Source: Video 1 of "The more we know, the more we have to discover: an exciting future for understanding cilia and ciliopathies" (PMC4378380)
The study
This is a report of the Cilia 2014 conference in Paris, not a single experiment. It reviews talks on how cilia and flagella are built, what they do, and the diseases caused by their defects. One section concerns intraflagellar transport (IFT), in which protein assemblies and their cargo, such as tubulin, are carried along the axoneme by molecular motors.

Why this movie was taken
It is the report's illustration of IFT in a living cell. The cell is Trypanosoma brucei, the parasite responsible for sleeping sickness, which has a flagellum. It expresses GFP:IFT52, an IFT protein fused to GFP, so bright signal reports where that protein is. The movie is a single greyscale panel, filmed with laser illumination, a spinning disc and an EMCCD camera. No drug treatment or mutation is mentioned. Life-cycle stage, frame interval and scale are not given, and no clock or scale bar is printed.

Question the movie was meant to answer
Where is GFP:IFT52 found in a live trypanosome, and how does its signal behave over time?

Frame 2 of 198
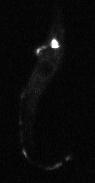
*Trypanosoma brucei* carries a single flagellum that starts at a basal body near the cell's posterior, leaves through the flagellar pocket and runs along the body to the anterior end. The cell assembles its axoneme at the distal tip, so tubulin and other parts must be delivered there. IFT trains do this: in trypanosomes as elsewhere, kinesin-2 drives them tipward and a dynein returns them. IFT52 is a core subunit of the IFT-B complex, so GFP:IFT52 marks the trains and any pool waiting to form them. The movie asks where that protein resides and how it moves.

Here GFP:IFT52 is very unevenly distributed. The brightest mass is most likely the pool at the flagellar base, though its saturation hides any structure or gradual loss. Just beyond it, short elongated patches lie where the proximal flagellum should be, probably trains that have recently left or are returning. The middle stretch is faint, and separate streaks mark the curved distal part up to a spot near the presumed tip. This discontinuity fits discrete trains rather than a uniform coat. The dim haze outlining the body may be cytoplasmic IFT52 or autofluorescence. One frame cannot show direction or speed.

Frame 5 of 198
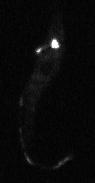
IFT trains are now moving toward the flagellar tip. Two faint GFP:IFT52 spots along the middle flagellum and the brighter streak entering the distal curve each advance step by step away from the base. They follow the flagellum's path while the basal pool and body outline stay put, so transport along the axoneme explains this better than cell drift. The direction fits kinesin-2-driven anterograde transport, although the motor is not labelled. Near the presumed tip, the gap between the last streak and the terminal spot closes, probably because a train is arriving where trains are known to be remodelled for return.

Near the base, two patches resolve into one compact, bright patch at the bend. Trailing IFT material may have caught up there, but the flagellum could also be leaving focus, and a short new flagellum ending there is possible. I see no clear retrograde train; known return trains are smaller and faster, so they are easily missed. The basal pool shows no measurable change.

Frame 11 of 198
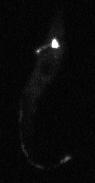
IFT trains keep advancing along one continuous track, but a small amount of IFT material now fails to move with them. The GFP:IFT52 streak that had entered the distal curve has travelled well around it, and two fainter trains behind it follow the same path at a fairly steady pace. The more distal of these two overlaps a spot at the start of the curve, forming one longer streak. That spot hardly travels and even slips slightly toward the base before the train reaches it. It could be a paused return train or a stalled fragment. A train meeting it fits passage on different doublets, since trypanosome trains are known to use two sets (PMC4015504) that this image cannot separate.

At the presumed tip, the elongated signal shortens from its rear while its far end stays put, as expected if a train's tail is arriving and compacting. Small return trains could also be removing material.

Near the base, the bright patch at the bend shrinks while fainter material extends toward it from the pool, probably newly loaded trains. The patch may be moving out of focus; a short new flagellum remains possible. The round dark area in the body haze is probably the nucleus, making cytoplasmic IFT52 more likely than before.

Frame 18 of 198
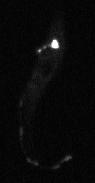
A piece of IFT material now travels back toward the base, the first visible return movement. The GFP:IFT52 spot held at the start of the curve separates from the train that overlapped it and moves baseward up the middle flagellum over about four frames, faster than the tipward trains, until it meets the next train coming down and can no longer be told apart. Dynein-driven retrograde transport explains this best, although the motor is not labelled. Its earlier pause suggests that return can stop and restart.

Tipward delivery continues around it. The leading streak rounds the curve and almost joins the signal at the presumed tip, while another train comes into view in the middle flagellum. The train behind the leader resolves into two spots that round the curve together, probably two closely spaced trains, and trains on the straight stretch move at a similar pace. The tip signal dims slightly even as the leading train nears; removal of IFT52 is likely, but defocus or bleaching could contribute.

Near the base, the patch at the bend stretches along the body, then becomes compact again, while fainter material creeps toward it from the pool. IFT material is probably collecting there and rounding the bend out of focus. I cannot follow a train beyond it, so a short new flagellum remains possible.

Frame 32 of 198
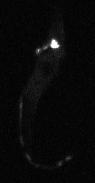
The flagellar tip now goes through something close to a full cycle of IFT delivery and clearance. The leading GFP:IFT52 train runs into the terminal signal, which becomes one longer, brighter streak and then shortens and dims to little more than half. Meanwhile the next train comes around the curve and nearly reaches it. Bleaching alone fits poorly, because the trains behind stay visible. The arriving material is more likely being taken apart and returned by dynein. Consistent with that, faint, fast streaks now run baseward between the tipward trains, at roughly two and a half times their speed. They are too weak to trace each one to the material leaving the tip.

The two spots in the second train draw together. It and the train entering the curve behind it cover similar distances, as motors of one kind would produce.

More trains appear mid-flagellum, almost filling that stretch. They probably come from the base, so part of the proximal flagellum must be out of view. Material still links the pool to the bend, where the patch again stretches along the body, but a short new flagellum is not excluded.

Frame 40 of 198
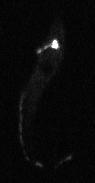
The flagellar tip completes a second round of delivery, so arrival and clearance look like a repeating process. The GFP:IFT52 train just behind the terminal signal merges with it, and the joined streak then shortens. A fainter streak soon trails behind the tip. It is probably the weak train that was rounding the curve ahead of the brighter one, although material parked there could look the same. Return traffic runs at the same time: faint streaks sweep baseward between the trains, and one can be followed along most of the visible flagellum. Its speed, more than twice that of the tipward trains, fits known dynein-driven return (5.6 against 2.4 µm/s for IFT52; PMC4015504).

The brighter train continues around the curve at a fairly steady pace, with another following at a distance. New trains appear where the flagellum comes back into view beside the body, so the middle stretch becomes an almost continuous string of beads.

Near the base, separate patches merge into a thin line between pool and bend while the bend patch weakens. A compact patch then re-forms there, with another closer to the pool. Brightness passes along this line from pool to bend, which favours outward flow of IFT material over a static deposit, but a short new flagellum could look similar. The saturated pool cannot show whether it is being depleted.

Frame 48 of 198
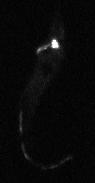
The supply of IFT trains to the middle flagellum now pauses. The rear of the GFP:IFT52 bead string moves tipward without a visible train replacing it, and the stretch beside the body where it comes into view empties. A gap also opens farther along, splitting the string into two train groups. The axoneme is thus nearly dark between trains, which supports a mobile population over a fixed coat. Known train departures are irregular, but weaker trains or those out of focus could escape detection.

At the tip, the faint streak closes on the terminal signal, so it was an arriving train rather than returning material. The brighter train behind lengthens, dims and almost joins them; its parts may be separating.

Near the base, the patch closer to the pool creeps outward and merges with the bend patch, which then brightens. This movement looks much slower than mid-flagellar transport, perhaps because of crowding or because the flagellum tilts in depth. I still cannot follow material past the bend.

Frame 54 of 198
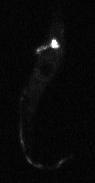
The flagellar tip is being cleared of IFT material before the next train arrives. The terminal GFP:IFT52 signal fades, while the brighter train behind it draws into a compact streak just short of the tip. That train's front part thins, so I cannot tell material handed over to the tip from material removed; no return train stands out in these frames. The train also covers less distance than those behind it, perhaps slowing near the remodelling site or tilting in depth.

Behind it, the train entering the curve resolves into two spots that travel round it together, probably closely spaced trains, and the next group follows. The gap upstream begins to refill, as a faint spot appears beside the body, so the pause was probably uneven loading rather than an arrest.

Near the base, the line between pool and bend becomes beaded and the bend patch loses its extension along the body. The beads shift outward, from pool toward bend, so IFT material is still being fed into the line.

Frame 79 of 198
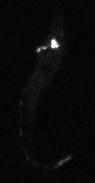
IFT trains have moved in convoy from the middle flagellum to the tip, where deliveries now outpace clearance. The GFP:IFT52 train waiting short of the tip reaches the end and fades. The two trains rounding the curve then arrive in close succession, before the first has cleared, and join into one long terminal streak that begins shortening from its rear. Such queuing is expected if remodelling for return takes longer than the interval between trains. No return train is resolved.

Behind the convoy the flagellum does not refill to its earlier level. Small, faint, spaced spots enter beside the body and travel tipward, so transport continues with less IFT52 per train. Bleaching may contribute, but the bright tip streak argues against it as the main cause. Loading probably varies in amount as well as timing.

Near the base, the beaded line gathers into two compact patches, leaving a dim gap beside the pool. This resembles an earlier state and suggests intermittent release, although a short new flagellum remains possible.

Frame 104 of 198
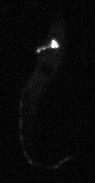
The flagellar tip now clears IFT material faster than it arrives, reversing the earlier backlog. The long GFP:IFT52 streak left by the convoy dims to about a third and thins to a faint, beaded remnant, even though several weak trains round the curve and the first of them reach it. Return transport is visible at just this time: with the flagellum otherwise sparsely filled, faint streaks run baseward along it at roughly two and a half times the speed of the tipward trains, and at least one can be followed over most of the visible length. Dynein-driven return is therefore the likeliest route out, in trains much weaker than those arriving, as expected if each load is split into several (PMC4015504). Bleaching cannot explain much of the loss, because the haze of the cell body hardly fades.

Upstream, supply recovers: spots enter beside the body in closer succession until an almost continuous string again spans the middle flagellum and leads into the curve. The sparse traffic I noted last time was therefore a temporary lull, as irregular loading would produce.

Near the base, material first bridges the dim gap beside the pool while the bend patch weakens, and that patch then brightens again. This order, with brightness passing along the line toward the bend, supports outflow from the pool. A short new flagellum is still not excluded.

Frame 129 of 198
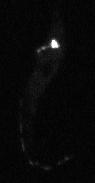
The flagellum settles closer to a balance between IFT delivery and clearance. Weak GFP:IFT52 trains from the recovered mid-flagellar string round the curve one after another, still separated by dark gaps. At the tip, the signal repeatedly draws compact, fades and lengthens as the next train joins, without rebuilding the earlier long backlog. Smaller loads are probably remodelled before many more arrive. Faint, fast return streaks still cross the string early on, then become harder to tell from background.

One brighter streak enters beside the body and travels steadily down to the start of the curve. Behind it, supply thins again: the entry stretch darkens before only a faint spot appears. This second lull favours uneven loading, though gradual bleaching may also weaken the trains.

Near the base, the bend patch stretches along the body, becomes compact and then dims. The line from the pool becomes beaded and gathers into a patch short of the bend. Brightness keeps passing along this line from pool to bend, so the recurring pattern is mainly outward movement. In this view it is less than half as fast as mid-flagellar transport, perhaps because the flagellum tilts in depth or trains are slow to leave. A short new flagellum would also feed itself outward and is not excluded.

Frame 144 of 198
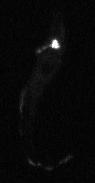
Uneven loading continues: the second lull ends as a stronger IFT train enters beside the body. After a few weak GFP:IFT52 spots, a patch appears, moves tipward and lengthens into a clear streak, perhaps with a second train close behind. Its strength argues against bleaching as the main cause of the lull. The middle flagellum ahead nearly empties, keeping only a faint lone train, because the last two trains of the earlier string leave for the curve. They draw into one long streak, travel round together and again resolve into separate spots, so they were probably closely spaced rather than fused.

At the tip, the weak trains ahead of this convoy merge into a compact signal that then lengthens and fades slightly. Clearance still roughly matches delivery, with no visible return train.

Near the base, the inner patch spreads toward the bend, whose patch brightens and then dims. This order favours outward flow. The new train could be material that left the bend during its earlier dimming, but its path between them is not visible, so a short new flagellum remains possible.

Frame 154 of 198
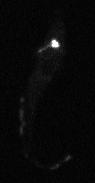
IFT loading stays in a productive phase, and a burst of trains refills the middle flagellum. The strong GFP:IFT52 streak separates into two trains that move tipward together, confirming a second one close behind. A third, fainter spot then enters beside the body. The weak lone train ahead of them advances at about the same pace, so the amount of IFT52 carried has little visible effect on speed.

At the tip, the signal first draws compact, then the front train of the arriving convoy merges with it into a long streak, which shortens again as the convoy's remainder closes in. Each load is thus condensed or cleared almost as the next arrives, with no return train resolved.

Near the base, the bend patch stands out compactly, then a thin continuous line links it to the pool again. This repeats the earlier redistribution, again with more outward than inward movement along the line, but does not exclude a short new flagellum.

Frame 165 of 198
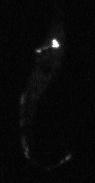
IFT keeps loading productively, and the terminal signal now looks like a zone where trains halt rather than a single endpoint. The rest of the arriving convoy merges into the tip's GFP:IFT52 streak, but a spot just short of the end then stays put while trains elsewhere keep moving. As signal between spot and tip thins, it stands apart again. Trains are probably parked or being disassembled there; the spot does not move baseward, so it is not a visible return train.

Upstream, the paired trains reach the curve with the fainter third behind at nearly constant spacing, and the weak lone train rounds ahead. A stronger fourth train then enters beside the body, so the smaller third load was not the start of another lull.

Near the base, the bend patch dims, then brightens again. At mid-flagellar speed, material would need roughly 20 frames to reach the entry stretch, so this dimming is unlikely to have supplied the fourth train. A short new flagellum remains possible.

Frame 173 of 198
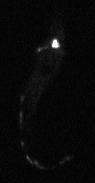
The tip clears IFT material during a gap in delivery, while several trains travel toward it at once. The terminal GFP:IFT52 signal fades and the spot just short of the end dims roughly in place, as expected if parked trains are being taken apart there. The weak lone train ahead is lost from view near the tip without rebuilding the signal; no return train is resolved.

The paired trains sweep into the bottom of the curve, still distinguishable, with the third and fourth covering similar distances behind them. A faint fifth train then enters beside the body, so loading continues, again unevenly.

Near the base, the bend patch dims as a thin line joins it to the pool, then a weaker compact patch re-forms. Brightness moves along the line toward the bend, so material is more likely passing onward than spreading back. The fifth train appears too soon after this dimming to have come from it at mid-flagellar speed, so the two regions remain unlinked, and a short new flagellum is still possible.

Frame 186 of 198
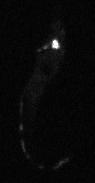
Trains already on the flagellum now renew the tip. The terminal GFP:IFT52 signal fades almost completely, then the paired trains sweep along the bottom of the curve as one long streak and stop there, drawing into a shorter, brighter one. A nearly empty tip refilled by the next load supports repeated delivery and clearance over a permanent tip store. No return train is resolved.

Behind the pair, the third train rounds the curve and dims on its floor, perhaps losing focus. A faint train just ahead of the fourth becomes distinct, so the fourth was probably closely preceded by a weak one. The fifth quickly became a compact, fairly bright spot, so I judged its load too early, while it was still entering view. A weak streak now follows, so loading continues.

Near the base, the bend patch dims and a stronger patch builds next to the pool. New material leaving the pool is the simpler reading, but return from the bend or a short new flagellum is not excluded.

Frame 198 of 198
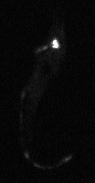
The flagellum ends the movie still delivering IFT trains to a tip that keeps clearing them. The third train re-emerges from the curve's floor and joins the terminal GFP:IFT52 signal, so its earlier dimming was probably loss of focus, not disassembly. The signal had drawn compact before this arrival; it then lengthens again but dims, suggesting that removal keeps pace. No return train is resolved in this last stretch.

The weak train and the fourth train round the curve with the fifth behind, their spacing nearly unchanged, so similar motor speeds serve unequal loads. After weak beads, a stronger train enters beside the body. Its timing could fit material that left the bend during the earlier dimming, but one coincidence does not link the regions.

Near the base, the bend patch brightens as material shifts outward, then dims and draws out into a line joined to the inner patch; a short new flagellum remains possible. Overall, GFP:IFT52 behaves as a bright basal pool feeding irregular, tipward trains that are repeatedly remodelled at the tip, with weaker, faster return traffic glimpsed earlier when the flagellum was less crowded.

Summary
IFT in *T. brucei* carries flagellar parts from a basal pool along the axoneme to the tip; known motors are kinesin-2 outward and dynein back. Times are frame numbers, since no interval is given. At frame 2, GFP:IFT52 fills a bright mass, presumably the basal pool, with separate trains along the flagellum. From frame 5, trains move tipward on one track at a nearly common speed, slowing only near the tip. At 14–17 one spot travels baseward. Arrival, shortening and dimming at the tip repeat by 32–40. Supply to the middle flagellum pauses at 48, stays weak to 79, recovers by 104, thins again at 129 and rises strongly at 144–165. A convoy makes a long terminal streak by 79, which falls to about a third by 104 while faint, fast streaks run baseward. The tip nearly empties between 173 and 186 before the next pair of trains refills it. Trains still arrive at 198. Between pool and bend, brightness repeatedly passes outward, but its link to the visible distal trains is never seen.

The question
The movie answers it largely. The location is fairly clear: GFP:IFT52 is concentrated in a bright mass at the presumed flagellar base, in a nearby line and bend patch, in discrete trains along the flagellum and at the tip, with weak haze in the body (frames 2, 32, 198). Tipward movement is also clear (5–18, 144–198), as are repeated accumulation and loss at the tip (32, 79–104, 173–186). Return transport is seen faintly: one spot by eye (14–17), and weak streaks about two and a half times as fast as the tipward trains (clearest at 18–48 and 79–118), close to the known ratio (5.6 to 2.4 µm/s; PMC4015504). They are lost at other times, and how much IFT52 they remove is not measured. Release from the pool is not tracked into the middle flagellum, and saturation hides most pool changes. The body haze fades by about a third overall, so bleaching affects slow brightness trends. Absolute speeds cannot be given without an interval and scale.

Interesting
1. Train supply is uneven, with lulls around frames 48–79 and 129 and bursts around 104 and 144–165. Loading or entry at the base may be gated. I am confident of the variation in the visible stretch, less so of its cause, because the proximal path is hidden. Long kymographs with an unsaturated base, plus photobleaching the pool, would test it.

2. Trains slow just short of the tip, a spot halts there and dims roughly in place (165–173), and the convoy queues there (79). Other work found little build-up and a stay of 3–4 seconds at the tip (PMC4015504), so remodelling may limit turnover when loads bunch. Confidence is moderate; tilt, defocus or bleaching could contribute. Bleaching the distal flagellum to follow return trains, and repeating this with IFT dynein depleted, would help.

3. Material between pool and bend moves outward throughout, at less than half the mid-flagellar speed in this view, and no onward movement past the bend is seen. It could be slow or crowded entry, a flagellum tilting out of focus or a short new flagellum with its own IFT. I favour the tilt but cannot choose firmly. Volume imaging with axoneme and basal-body markers would decide.

